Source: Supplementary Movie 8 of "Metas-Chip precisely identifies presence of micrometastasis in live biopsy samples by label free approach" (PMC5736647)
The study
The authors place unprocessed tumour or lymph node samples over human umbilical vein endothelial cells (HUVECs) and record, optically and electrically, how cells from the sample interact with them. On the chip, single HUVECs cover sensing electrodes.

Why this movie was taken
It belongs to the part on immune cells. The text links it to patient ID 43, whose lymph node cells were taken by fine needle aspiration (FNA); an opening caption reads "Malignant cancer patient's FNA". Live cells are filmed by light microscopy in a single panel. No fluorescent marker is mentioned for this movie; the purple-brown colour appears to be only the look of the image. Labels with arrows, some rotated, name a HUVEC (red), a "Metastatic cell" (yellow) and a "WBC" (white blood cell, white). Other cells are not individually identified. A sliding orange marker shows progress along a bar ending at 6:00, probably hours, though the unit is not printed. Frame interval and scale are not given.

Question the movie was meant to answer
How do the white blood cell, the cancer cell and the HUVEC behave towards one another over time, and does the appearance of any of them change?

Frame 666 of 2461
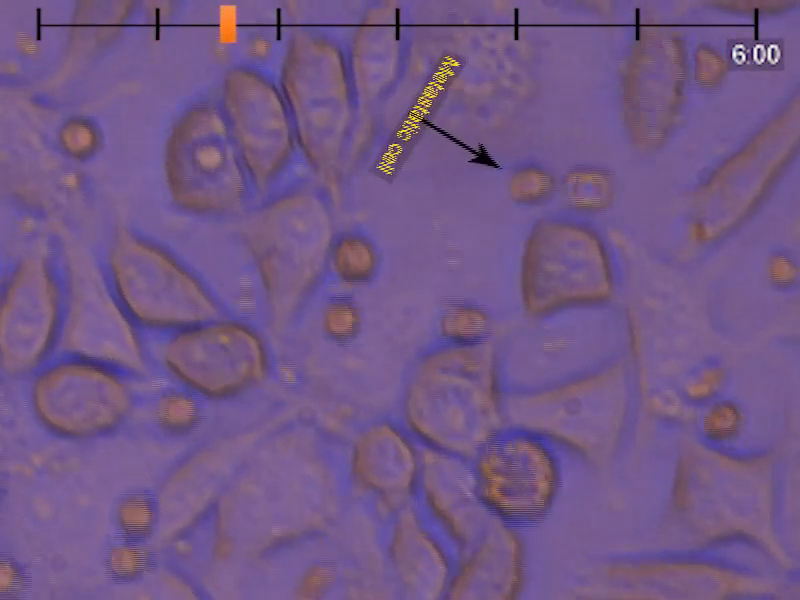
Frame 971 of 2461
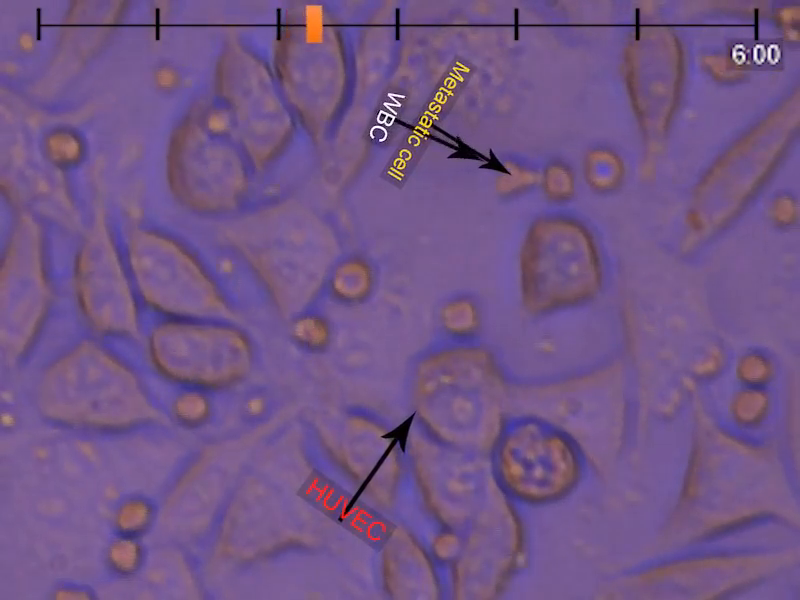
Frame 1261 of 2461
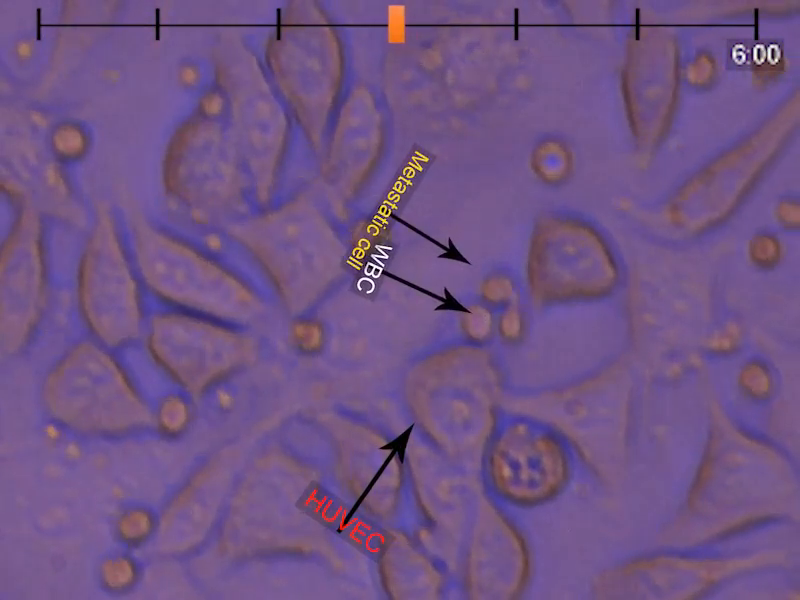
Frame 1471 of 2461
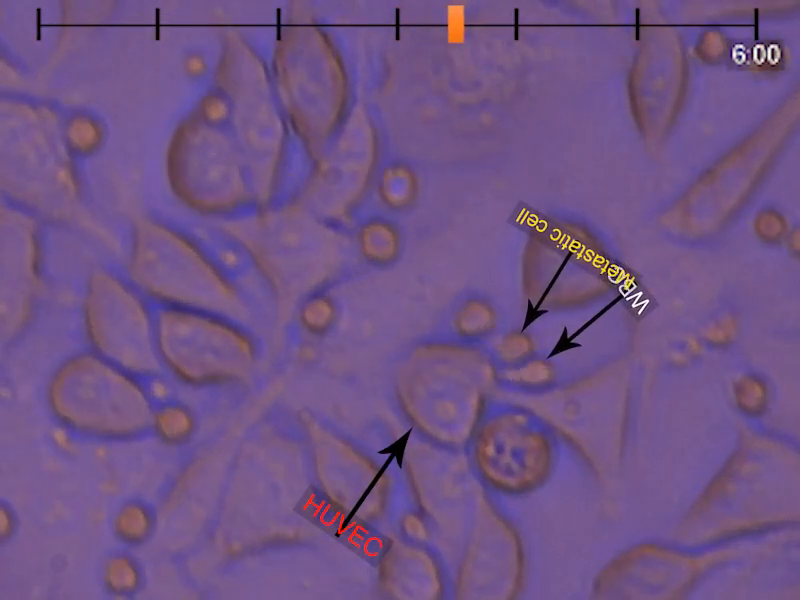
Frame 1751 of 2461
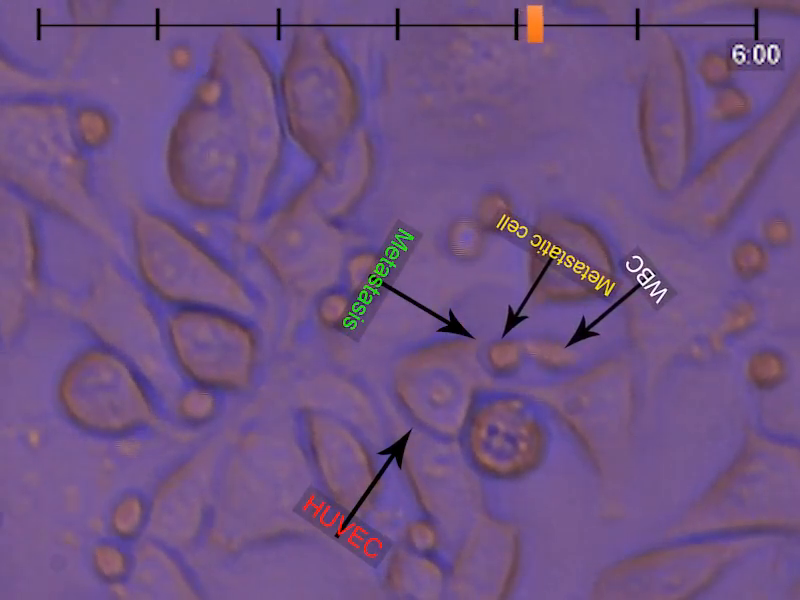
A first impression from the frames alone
An unlabelled small cell sits at the HUVEC for about two hours before and during the arrival of the labelled pair. Seen: a small round cell reaches the upper border of the HUVEC by about frame 619 and appears there in nearly every sampled frame until it leaves between about 1581 and 1718. If the bar is in hours, that is roughly 1.5 to about 4 hours, and the HUVEC blebs shortly after 5 hours. Known: a cytotoxic or death-receptor signal can act with a delay, and sublethal hits can add up. Inference: this resident touches the HUVEC longer than the labelled pair had when it left, so it is an equally good suspect, yet the authors' labels leave it out.

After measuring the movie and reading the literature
Unlabelled neighbour cell loiters, with no visible contact
One unlabelled small round cell hovered beside one blood-vessel cell for over two hours, but a strip of background separated them in all 94 frames measured and it left more than an hour before that cell died, so it is a weaker suspect than the cells still present.

What cannot be tested comes first: nothing in this film identifies the unlabelled cell, and one HUVEC death in one movie cannot assign a killer. What can be tested is whether the cell was there, whether it touched, and when it left.

It was there. One small round cell arrives from the upper right, parks above the labelled HUVEC at about 1.5 h and leaves the same way at about 3.9 h. It moves a median 2.8 px per five frames in a small area, and I saw no exchange with another cell.

It did not visibly touch. The background strip between it and the HUVEC is 11.5 px early and 15 px late, and 5 px or less in 0 of 94 sampled frames. A visibly touching pair, the labelled cancer cell and white cell, reads 5 px, with 59% of 63 frames at or below that. Against this, a denser run has a few low readings, and thin processes would be missed.

The same ruler is awkward for the authors' account. The labelled cancer cell also keeps 11 px from the HUVEC, with contact in 3% of 63 frames. The closest neighbour is a large granular round cell, at 3-6.5 px over 126 frames, although a wider search angle may shorten some values. It is unlabelled too, and may be a rounded HUVEC. If an overlooked suspect is wanted, this one has more contact than the small cell.

Timing weighs against the small cell. The HUVEC's edge pulls back at about 5.1 h and blebs follow, about 1.2 h after the cell left. The labelled pair is still present, after about 1.9 h nearby.

Residence alone need not kill. In Movie 5, from a non-malignant node, small cells sit at the edge of two HUVECs in 12 of 12 close-ups over more than 6 h, without blebbing. In Movie 8 other small cells seem to do the same, but my automatic count failed, so I claim no number. In Movie 7 a HUVEC collapses at about 4.7 h with a malignant cell nearby.

The paper does not mention the unlabelled cell. It excludes immune killing from healthy-blood and non-malignant controls, which leaves immune cells of malignant samples untested. Additive killing by T cells is known elsewhere, with damage fading over about an hour.

Best reading: a bystander, identity unknown. The frozen picture from about frame 2256 means that late bleb "persistence" is not data.

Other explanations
Odds for the cause of this one HUVEC death (separate from the 75% above; all inferred, sum 100%). 
(a) Delayed or sublethal hit by the unlabelled cell, 5%. For: long proximity at the upper border. Against: 0 of 94 frames in contact, gone 1.2 h; in PMC8410835 the modelled half-life of a T cell hit is 56.7 min in tumour cells. 
(b) Labelled metastatic cell, as the authors say, 30%. For: present at death; first edge movement is on its side (partly contaminated by moving arrows). Against: 11 px gap, contact in 3% of 63 frames; the visible blebs first appear on the opposite side; identity is only a label. 
(c) Labelled WBC or the pair together, 10%. Same timing; not separable. 
(d) Large granular neighbour, alone or with others, 25%. For: closest by the same measure (3-6.5 px) and beside the HUVEC from about f581, by eye. Against: it too moves away slightly before death (f1700-2151: 37% <=5 px); it may be a rounded HUVEC; the angle caveat. 
(e) No visible neighbour (stressed HUVEC, light, medium), 30%. For: Movie 7's HUVEC collapses at a similar bar time, 4.7 h. Against: most neighbours survive in both movies.

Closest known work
Nearest: PMC5736647 (source, opened in passages): same assay; says immune cells attach to HUVECs for 6-7 h without blebbing. New here: only that one unlabelled cell in Movie 8 stays about 2.35 h at a measured distance and leaves before death. 
PMC8410835 (opened in passages): additive sublethal T cell hits, half-life 56.7 min; differs in identified T cells, tumour targets and reporters. 
PMC4011687 (opened in passages): slow T cell killing of mouse keratinocytes needing prolonged direct contact; differs in target, species and loaded antigen. 
PMC7889896 (abstract only): liver cancer cells cause HUVEC necroptosis in non-contact co-culture, so contact is not always needed.

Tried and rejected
Two earlier trackers were off-centre or lost the cell; replaced by the disk tracker of a check, checked by eye. A touching-pair control in a check had centre distances of 46 px, so a track had slipped; discarded and replaced in a check. A check returned nothing. The automatic count of long-staying small cells in the field found only nuclei or texture, so no count of harmless residents is claimed. The open-substrate control returned an edge in only 4-24 of 56 frames, as expected, and is weak. Bleb-onset map partly spoiled by moving arrows. No scale bar, so no gap in micrometres.

